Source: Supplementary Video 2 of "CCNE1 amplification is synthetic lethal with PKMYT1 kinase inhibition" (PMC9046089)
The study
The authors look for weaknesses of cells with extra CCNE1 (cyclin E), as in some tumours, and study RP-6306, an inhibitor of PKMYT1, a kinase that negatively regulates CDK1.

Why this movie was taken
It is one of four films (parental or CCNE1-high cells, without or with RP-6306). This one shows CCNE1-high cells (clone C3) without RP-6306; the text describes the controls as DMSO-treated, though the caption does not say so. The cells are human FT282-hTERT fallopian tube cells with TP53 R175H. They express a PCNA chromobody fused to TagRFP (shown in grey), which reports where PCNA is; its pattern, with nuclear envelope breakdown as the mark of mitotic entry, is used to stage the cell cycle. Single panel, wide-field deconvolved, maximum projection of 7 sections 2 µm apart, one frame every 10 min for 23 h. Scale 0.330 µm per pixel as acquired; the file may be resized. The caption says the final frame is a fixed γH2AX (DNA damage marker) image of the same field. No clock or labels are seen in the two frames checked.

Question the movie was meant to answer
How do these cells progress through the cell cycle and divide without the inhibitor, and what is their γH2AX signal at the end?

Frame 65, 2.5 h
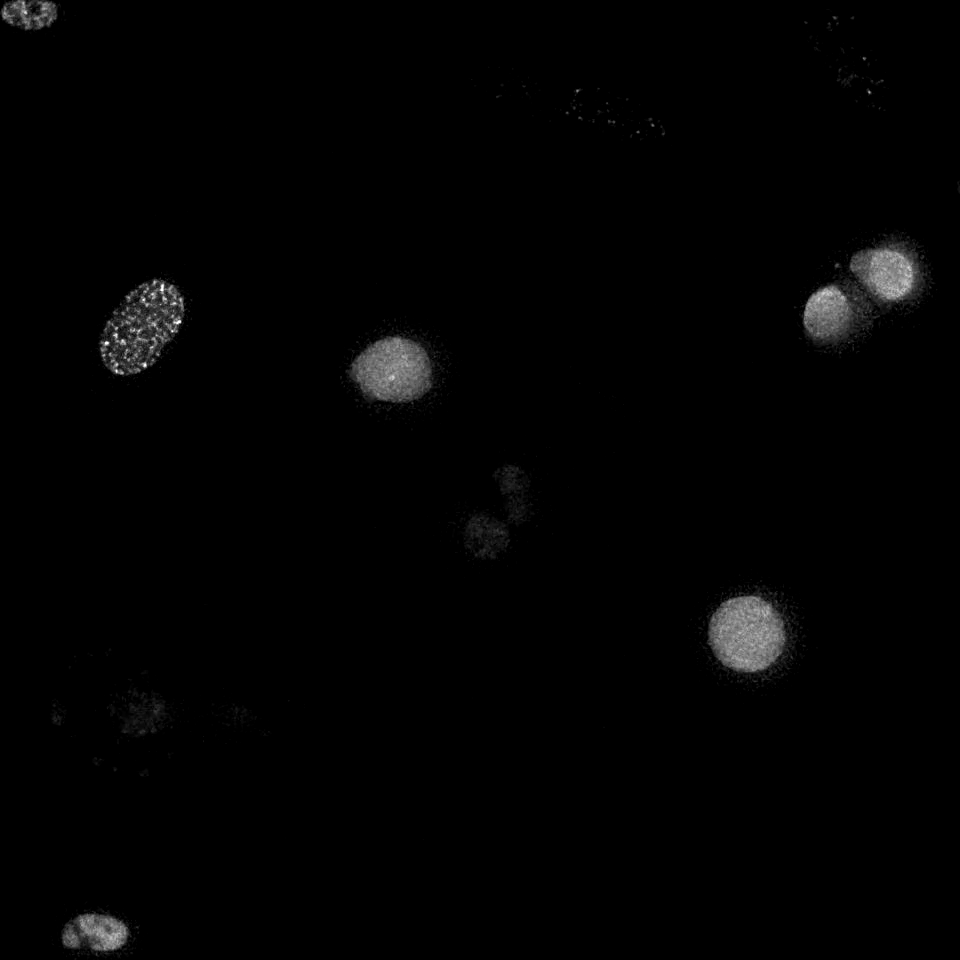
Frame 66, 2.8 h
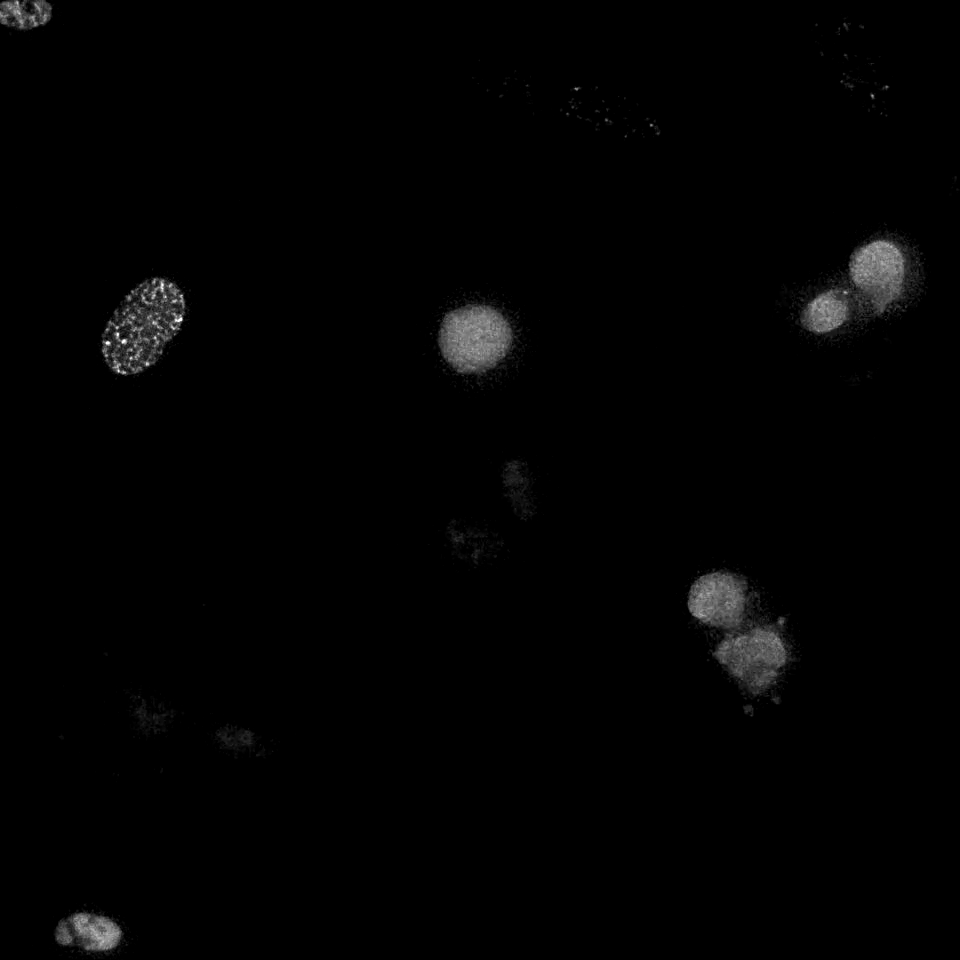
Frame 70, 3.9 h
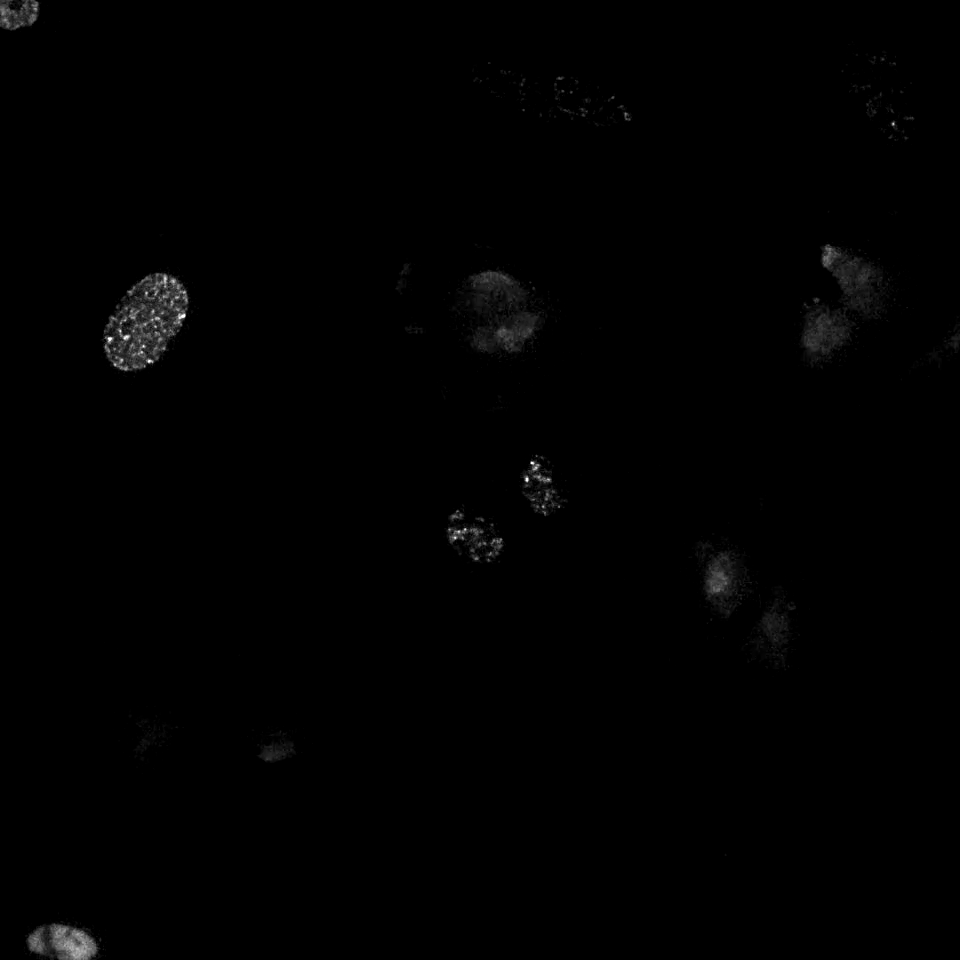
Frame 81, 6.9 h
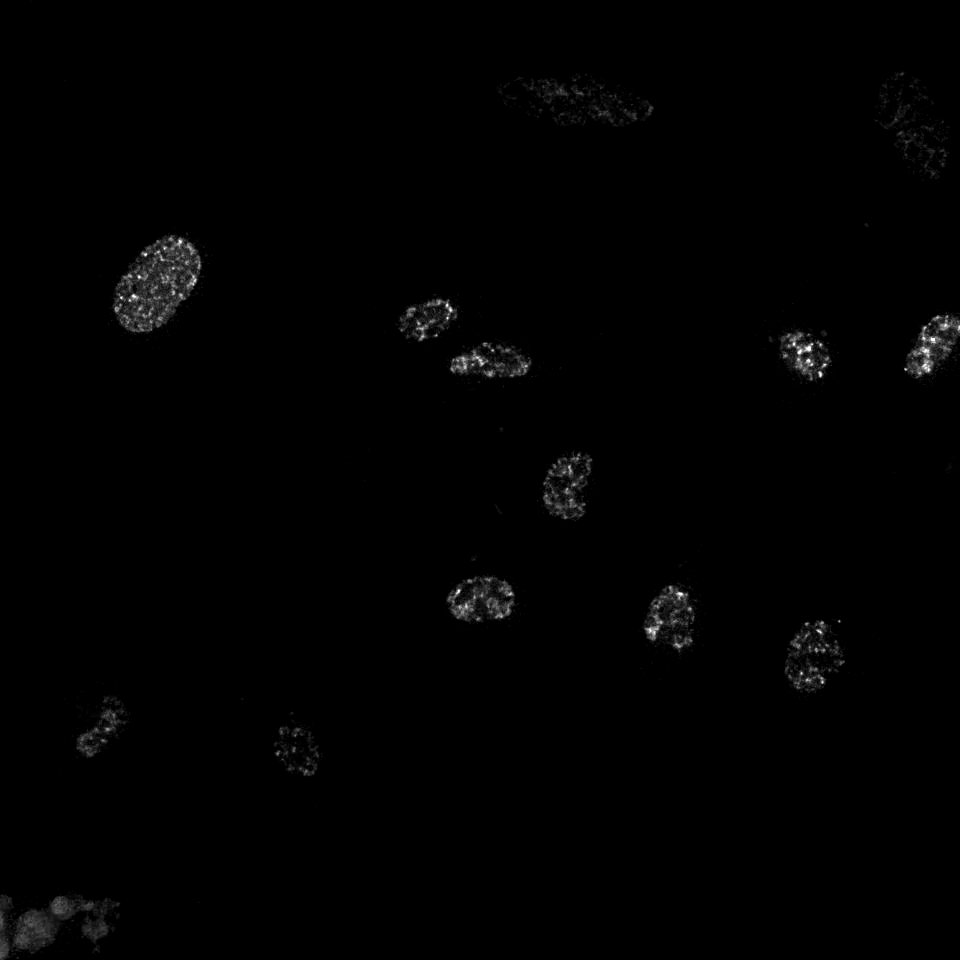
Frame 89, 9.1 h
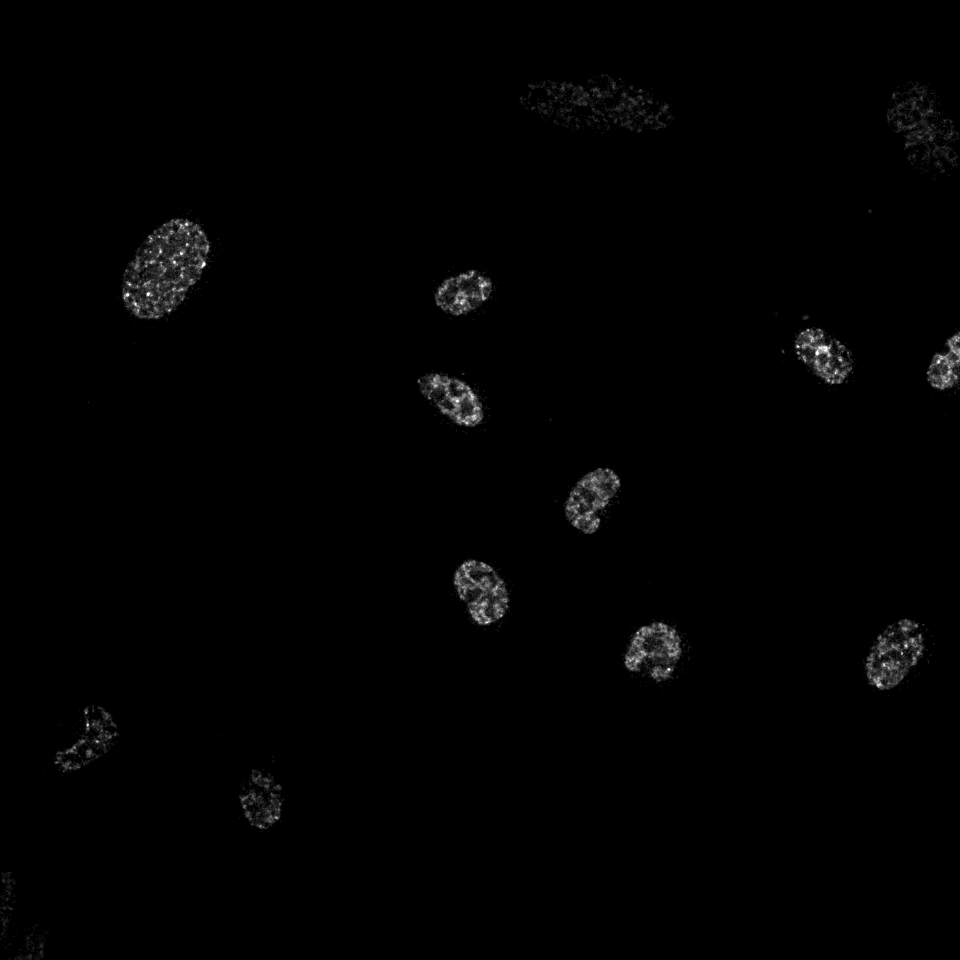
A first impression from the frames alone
S phase opens with sparse, patchy, bright PCNA clusters and becomes a fine network only later. Seen: at onset several daughters show separate bright clusters on a dark nucleus (central pair near frame 70; upper-right pair and lower notched nucleus near frames 77-84), then a denser, finer pattern by about frame 89. Established: early S usually shows many small foci spread through the nucleus, and excess cyclin E can impair MCM loading in other cells. Inference: after a G1 of only 1.3-2 h, cells may start with few licensed origins or locally clustered firing and fill in later. A small PCNA pool, small nuclei, or projection could give the same look.

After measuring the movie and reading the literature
Replication starts as sparse spots, then fills in
When these cells start copying their DNA the replication marker appears as scattered bright patches that become a dense mesh over about one to three hours, but parental cells, including a pair that waited nine hours after division, do the same, so it is not a specific sign of excess cyclin E.

No origin, EdU or MCM signal is present in these films, so the cause of the patches cannot be tested here; what can be tested is whether the pattern belongs to CCNE1-high cells.

The pattern is real. In the central daughters the PCNA sensor is dim and diffuse after division, breaks into bright separate patches at frames 68-72, and becomes a dense mesh by about 84-89. The upper-right daughters follow a few frames later. In nine of nine measured CCNE1-high nuclei the signal becomes uneven at onset and smoother by three to four hours later. Part of the look is display: nuclei that are dimmer at onset appear more uneven (rho -0.57), and only six of nine CCNE1-high nuclei brighten through onset. But the still dimmer pre-S nuclei are smoother, so clipping alone does not produce it.

The pattern is not specific to excess cyclin E or a short G1. It fills in the same way in 11 of 11 parental nuclei without drug and 7 of 8 with RP-6306. One parental pair could be followed from division at frames 20-22 to the first patches at 76-80, a wait of about nine hours. A large parental nucleus goes from a few spots at frame 24 to a packed nucleus by 48. This is the reader's own refuting result. Small nuclei are not the reason, since the CCNE1-high nuclei have about twice the parental area. The fourth film was not scored.

Some measurements lean the other way. CCNE1-high nuclei are slightly less covered at onset than untreated parental ones (p=0.048) and an hour or more later (p=0.012), and their median half-time is 9 frames against 4 and 5. The half-time difference is p=0.19 against untreated and p=0.033 against treated parental cells, while the coverage difference at +6-9 frames is absent against the treated field (p=0.24). With one field per condition and unequal brightness, this is only a lead.

The paper prints this early-S look as its staging key in a panel labelled without CCNE1, and reports short G1 and poor MCM loading. I found no analysis of how foci accumulate. HeLa chromobody imaging describes dots that appear at S entry and then increase; another study measured the rise at S start and modelled induced firing of neighbours. Cyclin E under-licensing is established in RPE1, but this pattern is no evidence for it.

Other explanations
1) Under-licensing after short G1 causes the sparse opening (about 4% as the cause of the pattern). For: the paper shows fewer C3 cells with high chromatin-bound MCM4; onset coverage is lower than untreated parental (p=0.048). Against: 18 of 19 parental nuclei show the same course, a parental pair after about 9 h does, and parental + RP-6306 is sparser. The deciding test, MCM and EdU per nucleus at onset, cannot be run here. 
2) Under-licensing only slows the fill-in (about 10%, compatible with the main explanation). For: median half-time of CV decline 9 frames, against 4 (parental) and 5 (parental + RP-6306, p=0.033); coverage at +6-9 is 0.50 against 0.62 (p=0.012). Against: half-time p=0.19 against untreated parental; coverage p=0.24 against parental + RP-6306; one field each, sisters not independent, seven uncorrected comparisons, unequal brightness and nuclear area. 
3) Low signal or black clipping (about 5% as sole cause; likely a contributor). For: dimmer nuclei look more uneven (rho -0.57). Against: in 22 of 22 nuclei with a pre-onset reading CV was lower before onset, and in 19 of those 22 signal was rising. 
4) Small nuclei. Against: CCNE1-high nuclei are about twice the parental area (2194 against 1171 px at onset). 
5) Late-S foci mistaken for onset. Against: the clusters follow the diffuse G1 phase after a seen division.

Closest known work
Nearest opened: PMC3447815 (passages), a HeLa PCNA chromobody line; S entry is the shift from diffuse signal to dozens of small dots, number and size rising into mid S. Same: sensor type and sparse-then-more course. Differs: HeLa, confocal 3D, dots 'throughout the nucleus', no cyclin E. PMC4829661 (passages): RFi number in live HeLa rises at S start (tau 15 min), with induced firing of neighbours; differs by model, and its rise is faster than the 40-90 min half-times here. PMC4829660 (passages): early-S foci uniformly distributed, moderately more in mid S. PMC8860095 (passages): cyclin E shortens G1 and cuts early-S MCM loading 2.5-fold in RPE1; PCNA used for timing, no onset focus pattern seen in the passages. Not opened beyond abstracts: PMC5720591, PMC4352884. Left as new: only a possible, unproven slower fill-in in this CCNE1-high clone.

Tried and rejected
A first draft said all 19 parental nuclei show the sequence and that the nucleus always brightens; the per-nucleus count gives 18 of 19 and, in CCNE1-high, 6 of 9. Only 2 of 8 parental + RP-6306 nuclei have a usable pre-onset reading, so their onset jump rests on images. First feature script gave no output, a second hit a missing frame; rerun as checks. The first mask fragmented nuclei at onset and was replaced by a convex-hull mask. Focus density did not separate early from later S at this resolution. Coarse half-nucleus unevenness did not differ between films (p=0.34 and 0.75, a check, old mask).

